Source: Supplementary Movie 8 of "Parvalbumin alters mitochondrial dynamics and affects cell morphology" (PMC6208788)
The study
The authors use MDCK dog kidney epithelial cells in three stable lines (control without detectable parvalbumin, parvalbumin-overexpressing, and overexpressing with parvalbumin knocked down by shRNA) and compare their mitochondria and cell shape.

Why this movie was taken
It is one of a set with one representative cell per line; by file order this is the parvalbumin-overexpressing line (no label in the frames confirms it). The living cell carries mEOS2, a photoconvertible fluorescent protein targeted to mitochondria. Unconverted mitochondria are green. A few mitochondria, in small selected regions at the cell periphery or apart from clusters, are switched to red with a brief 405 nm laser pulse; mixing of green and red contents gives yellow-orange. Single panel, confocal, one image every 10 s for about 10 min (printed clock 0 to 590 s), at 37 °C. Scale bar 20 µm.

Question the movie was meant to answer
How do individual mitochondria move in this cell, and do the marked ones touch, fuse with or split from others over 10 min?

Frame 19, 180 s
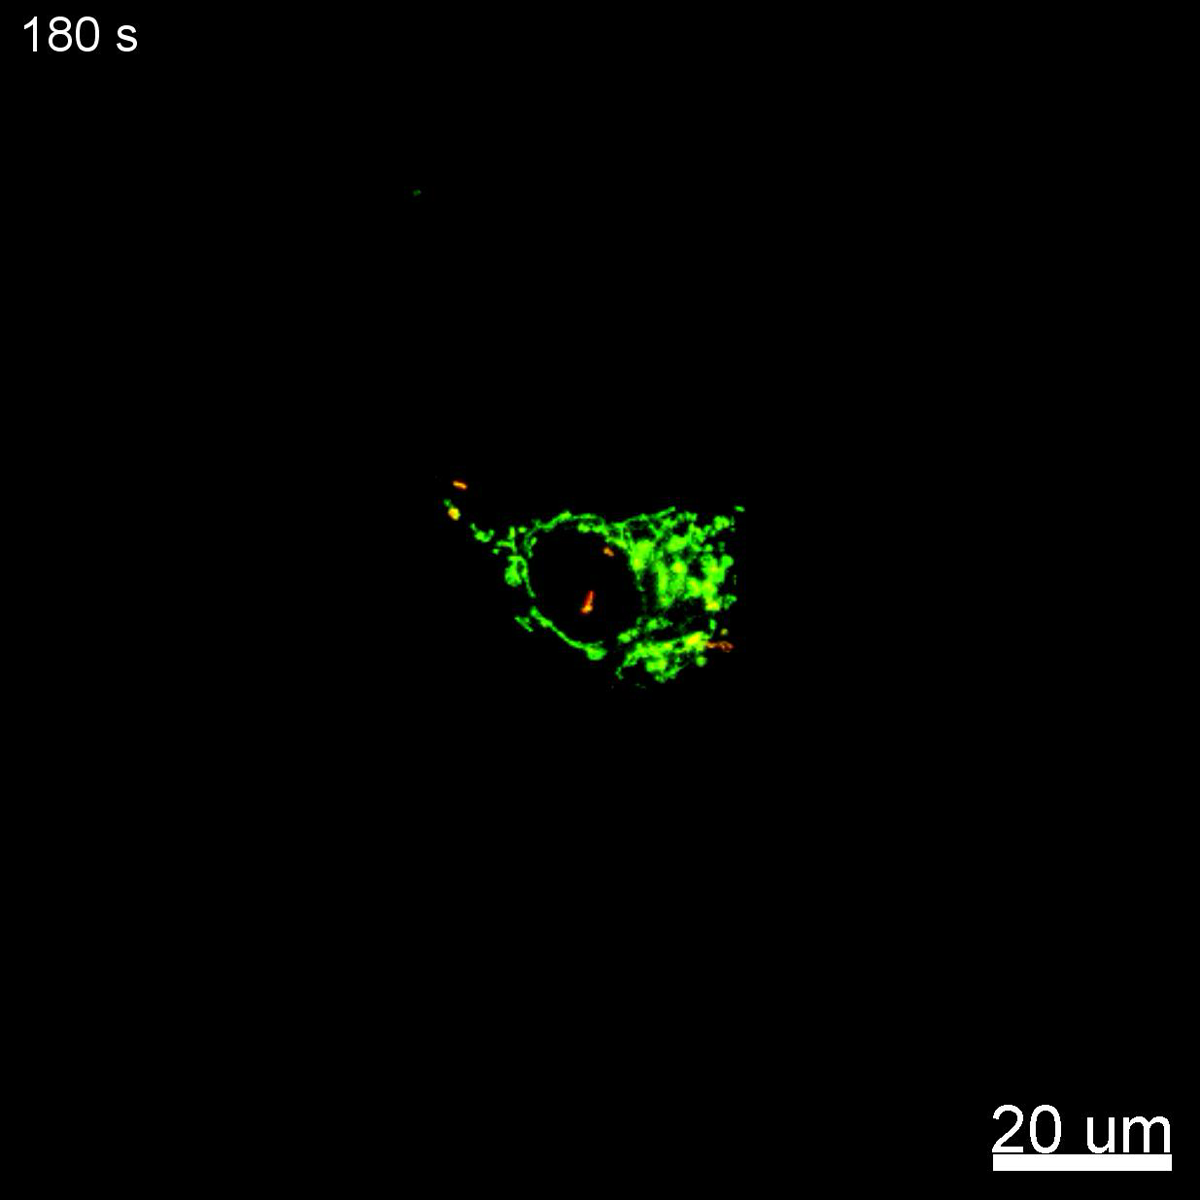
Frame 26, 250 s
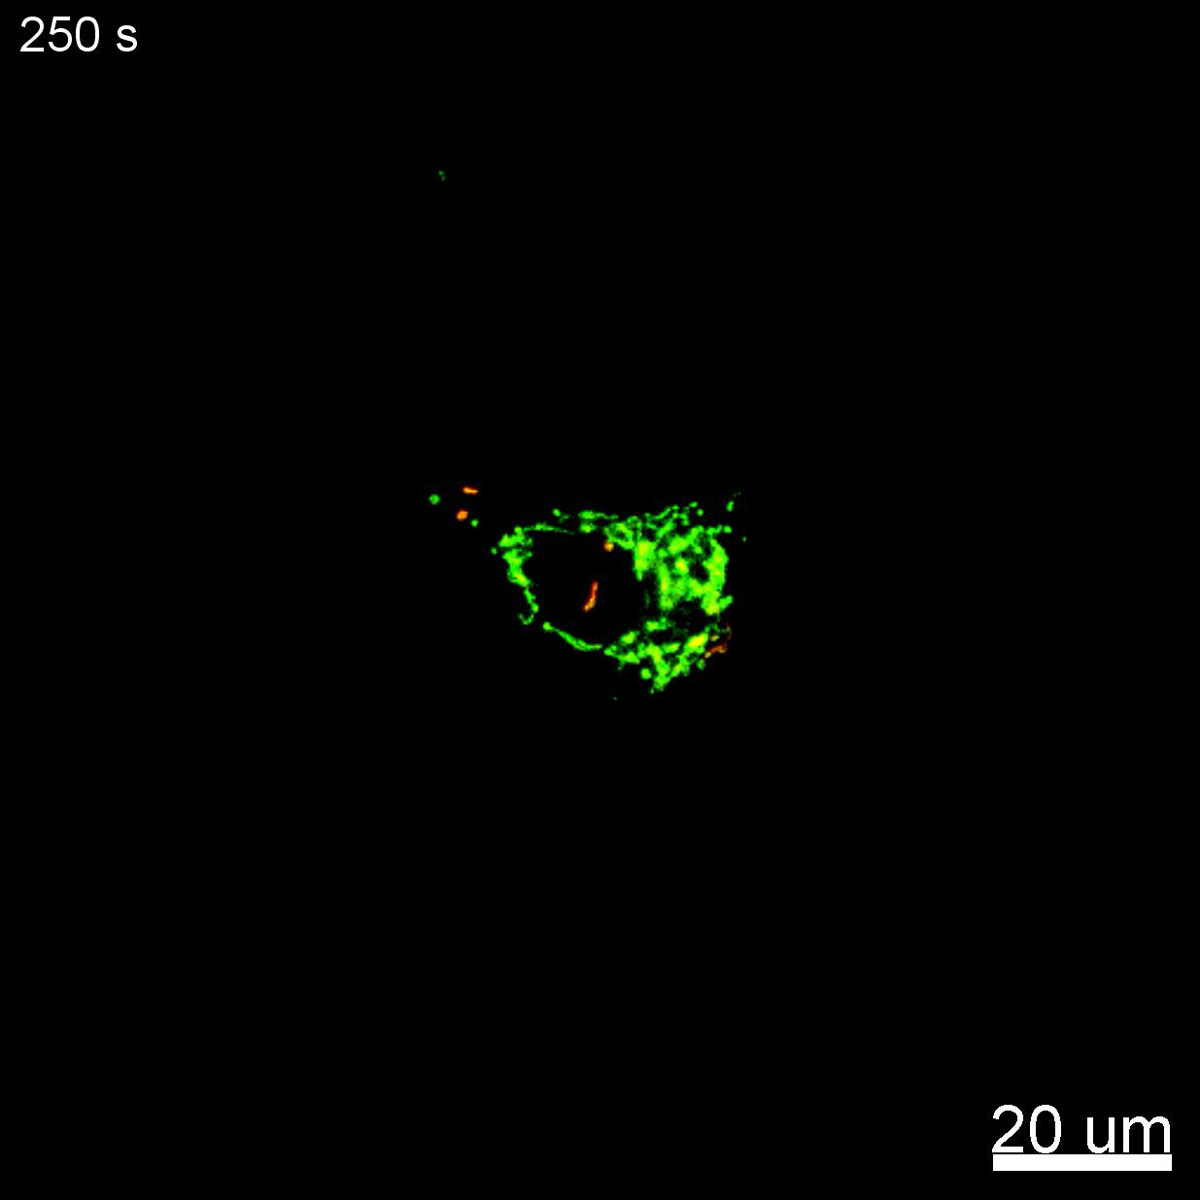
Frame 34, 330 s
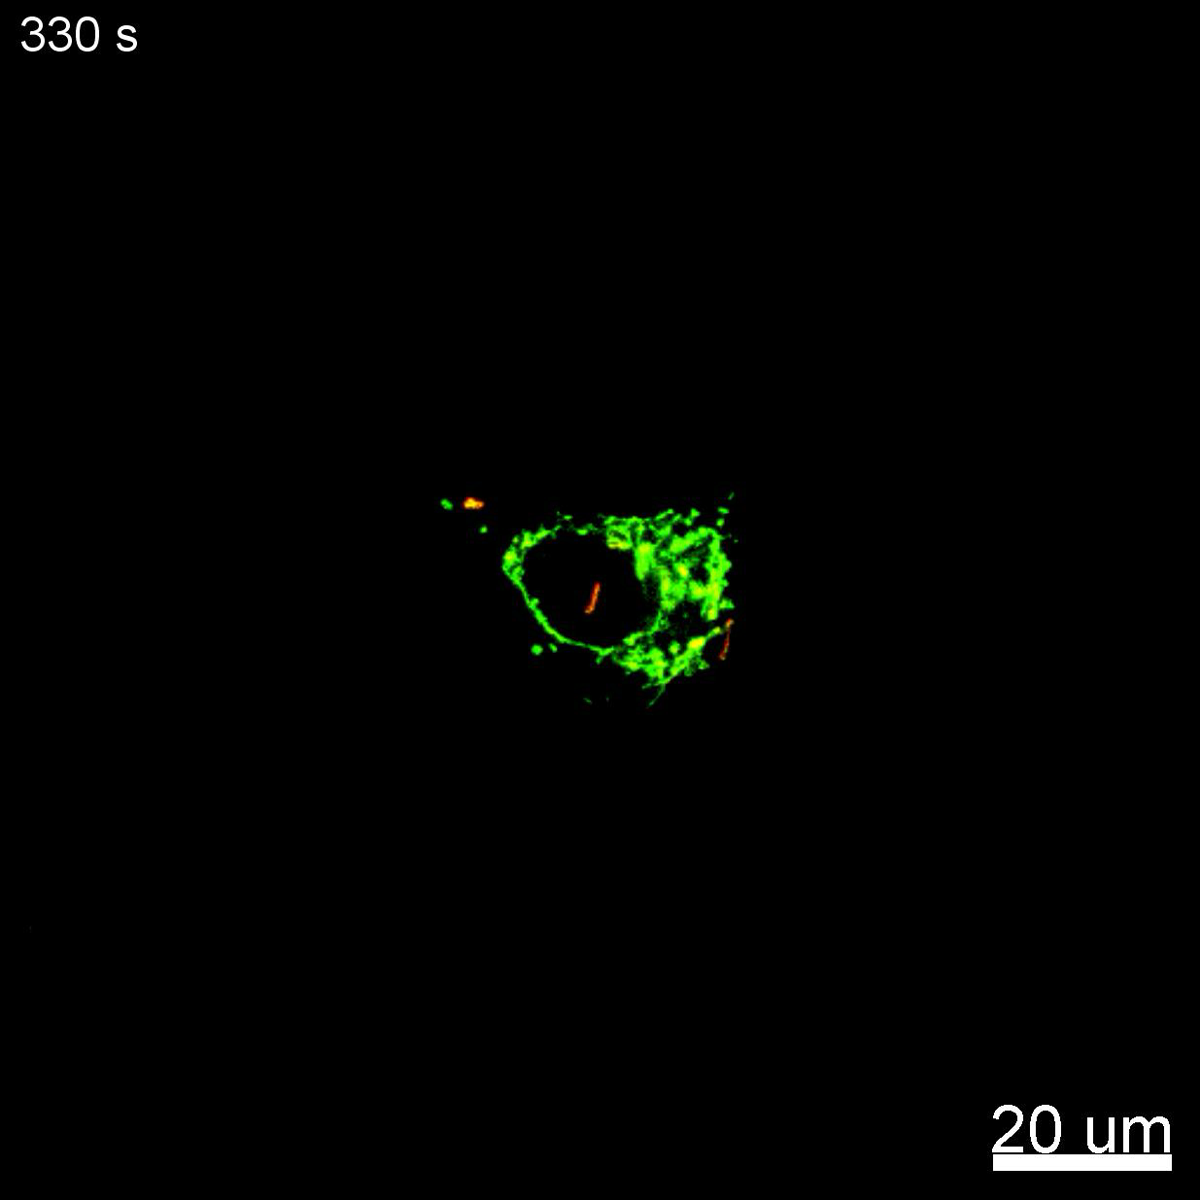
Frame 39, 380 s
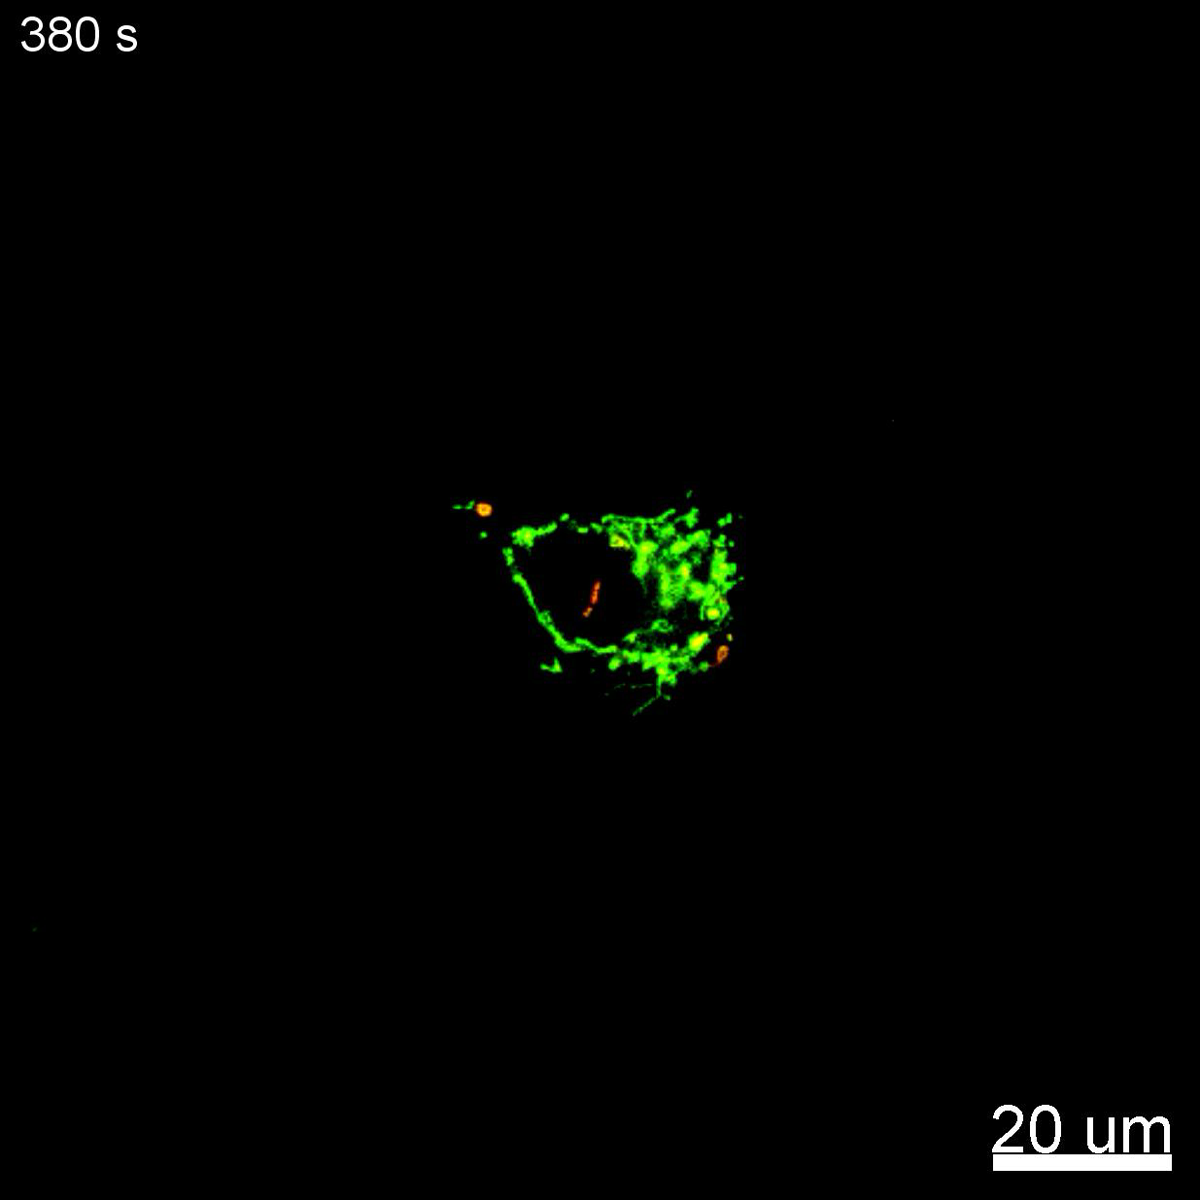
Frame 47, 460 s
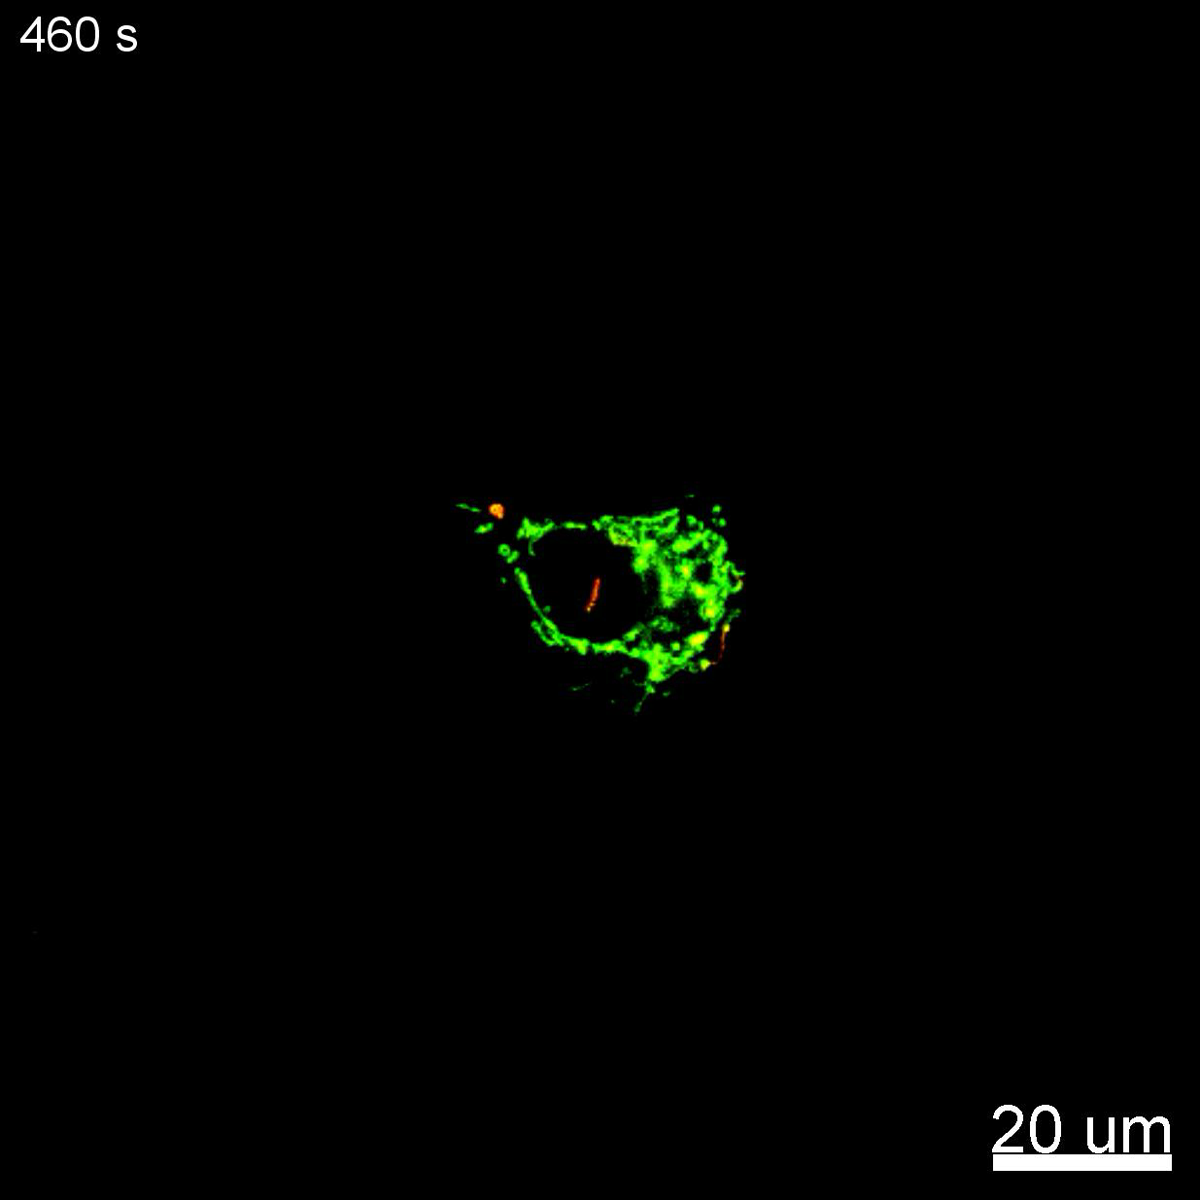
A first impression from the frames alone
The two marked mitochondria merge with each other but not detectably with unmarked mitochondria that touch them. At 250-260 s the pair are short, nearly parallel rods. They meet by about 280 s, form one compact body by 330 s and a ring-like body by 370-380 s, then travel together. Several unmarked mitochondria press against the same organelles without lasting mixing. This could be chance, but it could also mean that fusion partners are selected, or that the light pulse put the two marked organelles in a similar altered state, such as depolarised or clumping. Both were already converted, so colour cannot prove that they fused.

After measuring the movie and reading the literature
Two tagged mitochondria join; no special partnership shown
In one kidney cell, one pair of light-tagged mitochondria meets and then moves as a single round body while about four contacts with untagged ones leave no lasting mixing, but that is what ordinary, mostly fruitless mitochondrial encounters would give, and another movie of the paper shows the opposite.

This rests on one marked pair in one cell. The comparisons that would decide the proposed cause, union rates by partner type over many cells, a light-dose series, a membrane-potential dye and super-resolution, cannot be run on these files.

What is seen: two mitochondria at the cell edge, converted to red together, wander 2.7-4 µm apart for about four minutes and touch at 280 s. For 80 s they look like two parts joined at a neck. From 370 s they are one rounded body, which stretches, rounds up and is not seen to divide before 590 s. A dim centre appears in some frames only, in a partly saturated display. The reported sequence is real, with the single body slightly later than stated.

I counted about four unmarked contacts. In the clearest, at 140-190 s, the marked organelle turns yellow and then recovers its colour, and the green body that appears beyond it carries no extra red. Two others leave no trace. The last is unresolved: green over the joined body rises at 490-590 s, which counts against the no-mixing claim, but the colour swings back between frames, as overlap would do and mixing would not.

Does this show partner selection or light damage? Not on this evidence. The paper's rates for this line imply fusion in about one encounter in seven; a co-author reports one in fourteen for neurons. Four contacts without fusion are expected about half the time, and one of one against none of four gives p = 0.20, for a case chosen afterwards. The union itself was less likely than not by the same rates, so luck or proximity played a part. The compact shapes were there before the light pulse: the lower body measured 12.7 by 11.4 pixels before and 12.5 by 10.7 after. This speaks against pulse-induced rounding; potential remains untested.

The paper's selected-region movie, from another line, shows the reverse: one marked pair touches and parts, the compact member unchanged, while an unmarked mitochondrion mixes with the marked rod, whose red/green ratio falls from about 3 to 1.4-1.9. It also proves the colour test works. Over both movies, one of two marked pairs united, and one of about five unmarked encounters mixed.

Fusion of the pair is inferred at about two in three; their equal colours leave docking possible. Figures 5 and 6 report contacts and fusion rates but no partner comparison. Since fusion is scored by colour, unions between converted mitochondria may go uncounted: a small limit of the method, not new biology.

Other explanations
1) Tight docking or wrapping of two unfused mitochondria, about 35% for the pair's physical state (alternative to fusion, not to ordinary encounter). For: two lobes and neck for about 80 s, dim centre in some frames, same colour. Against: none of the later frames shows two bodies; it stretches and rounds as one. Conserved area fits either. Super-resolution or one-member marking needed.
2) Light pulse altered both organelles, about 5%. For: compact and ring-like shapes; such shapes are known in stressed mitochondria (PMC12377718). Against, new test: the compact shapes predate the pulse. Before conversion (frame 1) lower body 12.7 x 11.4 px, eccentricity 0.44; just after (frame 3) 12.5 x 10.7, 0.51; upper body 14.1 x 9.5 before, 14.2 x 9.8 after; both then lengthen by frames 9-12. Converted organelles in MOESM10 divide, move and mix with unmarked ones. Membrane potential remains untested.
3) Active partner selection, about 3%. 1 favourable pair, 1 contrary pair with a marked-unmarked mixing beside it (MOESM10).
4) Late partial mixing with an unmarked mitochondrion at 490-590 s, about 15% and compatible with the main reading: green rises, but colour reversals point to overlap.
5) Artefact of decoding: excluded for frames 26-43, no duplicate frames. Projection overlap without contact: unlikely for 310 s of joint movement, not excluded in depth.

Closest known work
Nearest: PMC6208788 (source, opened): same assay, most contacts do not mix, rates plotted; differs in having no partner-type analysis.
- PMC4798454 (opened; Kaasik, also an author of the source): in cultured cortical neurons only one in 14 contacts gives fusion. Same point, other cells.
- PMC3359327 (passages opened): HeLa/MEF mitochondria fuse and divide in several orders; checked with photoactivated marker. Same kind of event; no marked-marked comparison.
- PMC12377718 (passages opened): lasso and donut mitochondria form in gastric cells, with stress and also otherwise. Similar ring shape; not by union of two converted organelles.
- PMC2234339 (selective fusion; seen only as a citation in a check, not available): a lead only.
What is left as new: nothing biological; only the remark that unions between two converted mitochondria are invisible to the colour criterion.

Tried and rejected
- Colour equalisation as a test of pair fusion: R/G already equal (1.86 and 1.87 at frame 27), uninformative.
- Counting red peaks or holes in the merged body: 1-3 peaks and no hole, while single bodies also gave 1-2 peaks; not discriminating.
- Core/rim dip as proof of a ring: inconsistent between frames.
- Green rise at 490-590 s as evidence of late mixing (p=0.0006, frames not independent): against a clean 'no mixing' reading, but it reverses, so overlap is likelier.
- Summed red rises about 15% on merging: not explained; clipping and blurred edges possible.
- Red at the lower right marked patch as same-cell marked-unmarked fusion: yellow saturated spots present before conversion; not interpretable.
- Pulse-induced rounding: shapes the same before and after.
- Searches for donut and selective-fusion originals gave no openable copies.

